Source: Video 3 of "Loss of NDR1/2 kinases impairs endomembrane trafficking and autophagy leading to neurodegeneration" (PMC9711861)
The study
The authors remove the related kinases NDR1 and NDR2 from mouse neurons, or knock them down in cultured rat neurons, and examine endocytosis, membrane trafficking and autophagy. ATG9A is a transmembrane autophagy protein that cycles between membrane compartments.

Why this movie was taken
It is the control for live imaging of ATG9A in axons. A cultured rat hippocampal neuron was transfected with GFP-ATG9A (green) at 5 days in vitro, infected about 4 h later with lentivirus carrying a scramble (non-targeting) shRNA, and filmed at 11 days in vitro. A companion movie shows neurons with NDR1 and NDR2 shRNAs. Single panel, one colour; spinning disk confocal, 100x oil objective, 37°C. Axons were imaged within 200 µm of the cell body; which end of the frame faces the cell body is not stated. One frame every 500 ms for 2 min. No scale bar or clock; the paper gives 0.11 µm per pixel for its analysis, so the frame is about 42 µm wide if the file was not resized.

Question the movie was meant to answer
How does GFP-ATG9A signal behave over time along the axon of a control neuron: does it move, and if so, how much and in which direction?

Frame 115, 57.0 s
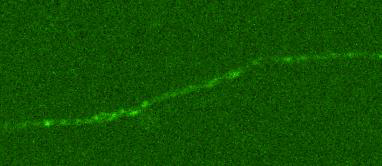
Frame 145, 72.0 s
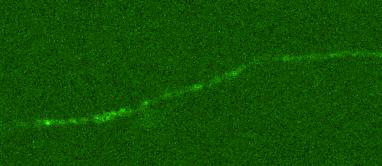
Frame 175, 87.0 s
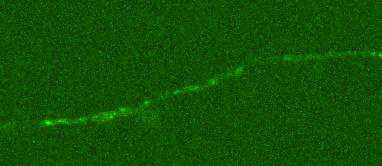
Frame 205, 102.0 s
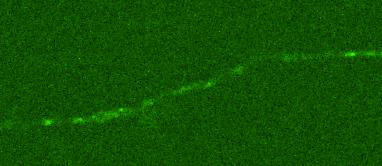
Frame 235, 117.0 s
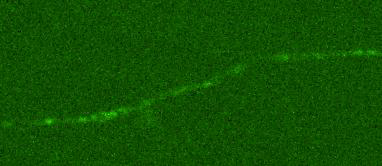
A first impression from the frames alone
The axon beyond the opposite-end punctum nearly empties of ATG9A while membrane builds up on the approach side, then partly refills after the held cluster is released. Frames: at the start, signal runs past the punctum to the edge of the view, and the gap on the approach side is dim. From about 57 to 96 s the stretch beyond is almost dark, while the approach side holds extra clusters. After a spot leaves the far side of the punctum near 96.5 s, dim signal reappears near the edge and persists to the end. Uniform bleaching would not darken one side while the other brightens. Inference: the punctum may act as a temporary gate that limits supply downstream. Alternatively, the outer stretch drained through its other end at the same time, or went out of focus.

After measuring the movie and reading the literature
No good sign one spot gates the axon
In this one control axon a short stretch dims while the stretch next to it brightens, but the dimming began before a package stopped there and most of it was not undone when the package moved on, so ordinary stop-and-go traffic on a fading background is the likelier reason, not a gate.

The deciding tests cannot be run on this file: there is no fill marker to exclude defocus and no way to label ATG9A upstream and measure flux across the punctum. Everything below is one axon and one hold-and-release event.

Most GFP-ATG9A clusters here travel left, probably towards the cell body because the paper reports mostly retrograde movement. A fixed punctum lies about 5 µm from the left edge. The first reader proposed a gate: the stretch beyond empties from 57 to 96 s while membrane gathers before it, then refills after release.

Part of this is seen. In a drift-corrected kymograph the gap doubles and the stretch beyond falls to about 0.6, against 0.83 for the whole axon. Measured from 20-56 s instead, the outer stretch falls to 0.82 and the gap rises 1.29-fold.

Four things speak against the gate. The outer stretch first falls at the start of the movie, is flat to about 80 s, and is still at 142 units some 7 s after the cluster parked. After release, x15-40 is lower still (75 units); only the last 1.5 µm recovers, from one cluster that parks there. Of two bright clusters followed across the punctum, one passed without a visible stop and one waited about 20 s. The gap gains about three times what the outer stretch loses, even with an upper-bound bleach correction.

Some results speak for the first reader. The drop at 80-96 s overlaps the hold and is one of the two steepest in 357 windows of this axon; no window in the knock-down movie drops as far. No other pair of neighbouring windows in either movie showed a see-saw as large, by a strict test. So I do not claim that chance alone gives such patterns often. Bleaching alone also fails: x15-41 and a far stretch (x249-284, 0.39) fall by more than the whole axon, and static blobs fade unequally.

The reading I keep, at about 70%, is ordinary stop-and-go of few clusters, some leaving the frame edge, over a fading background, with no causal link across the punctum. That independence is inferred. Defocus (12%), a gate (10%) and edge drainage alone (8%) remain.

Figure 5H shows what looks like the same axon mirrored, with the fixed punctum, the passing cluster and the waiting cluster marked. Build-up of cargo at stationary objects is reviewed in PMC6823667, and stops of autophagy organelles at boutons are measured in PMC6884526. What would be new is only a brief downstream loss beside a waiting ATG9A cluster, which I put at 8%.

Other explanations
(a) Punctum or waiting cluster as a temporary gate, about 10%. For: the 142 to 92 drop at 80-96 s falls within the hold and is rare in position (2 of 357 windows in V3, 0 of 357 in V4). Against: about 7 s of hold pass with no drop, the first fall precedes the hold, x15-40 falls further after release, 1 of 2 clusters passed freely, amounts do not balance. 
(b) Local defocus or tilt, about 12%. For: y-drift about 4 px at this end, widening of dim stretches, uneven fading of static blobs, and similarly low far stretch. Against: the punctum keeps its width, x0-14 regains a spot. Untested without a fill. 
(c) Drainage through the frame edge alone, about 8%. For: spots leave the left edge early. Against: cannot give the gap gain; outside the frame is unseen. 
(d) Display or compression: unlikely; background steady at 80-85.

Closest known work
Nearest opened: PMC6823667 (review, passages), citing Sood 2018 and Che 2016 (not opened) that stationary cargo stalls moving cargo and gives local build-up in axons. Same: hold next to a fixed object. Differs: not ATG9A; no loss downstream in the passages read. 
PMC6884526 (passages): LC3/SIPA1L2 amphisomes in rat hippocampal axons stop at boutons for measured times and move on. Same: stop-and-go; differs: marker and known boutons. 
PMC13419745 and PMC6999640 (passages): axonal ATG9 supply needs KIF1A and AP-4; no gating in the passages read. 
PMC7360120, PMC9298430, PMC10101500 (search abstracts only): capture at terminals and ATG-9 at synapses. 
Left as new: only the possible brief downstream loss beside a waiting ATG9A cluster, one event, unproven.

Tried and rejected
Mass balance: does not balance. Detrended correlation: -0.34. Window-pair correlation after dividing by the total: -0.76 here, but down to -0.67 in other V3 pairs and -0.92 in V4, so not diagnostic. Slanted-line search for dim carriers: the 34 s and 96 s clusters are found (211 and 100), but weak hits are as common in the reverse direction, so dim flux during the hold cannot be counted. My earlier claim that chance coincidence readily gives such a see-saw: not supported by the window-pair counts, so I narrowed it. Split of the held cluster, with a faint rightward track from about 94 s: single frames too faint. 'Artefact' as the label: rejected, since bleaching alone cannot give the local falls or the gap gain.

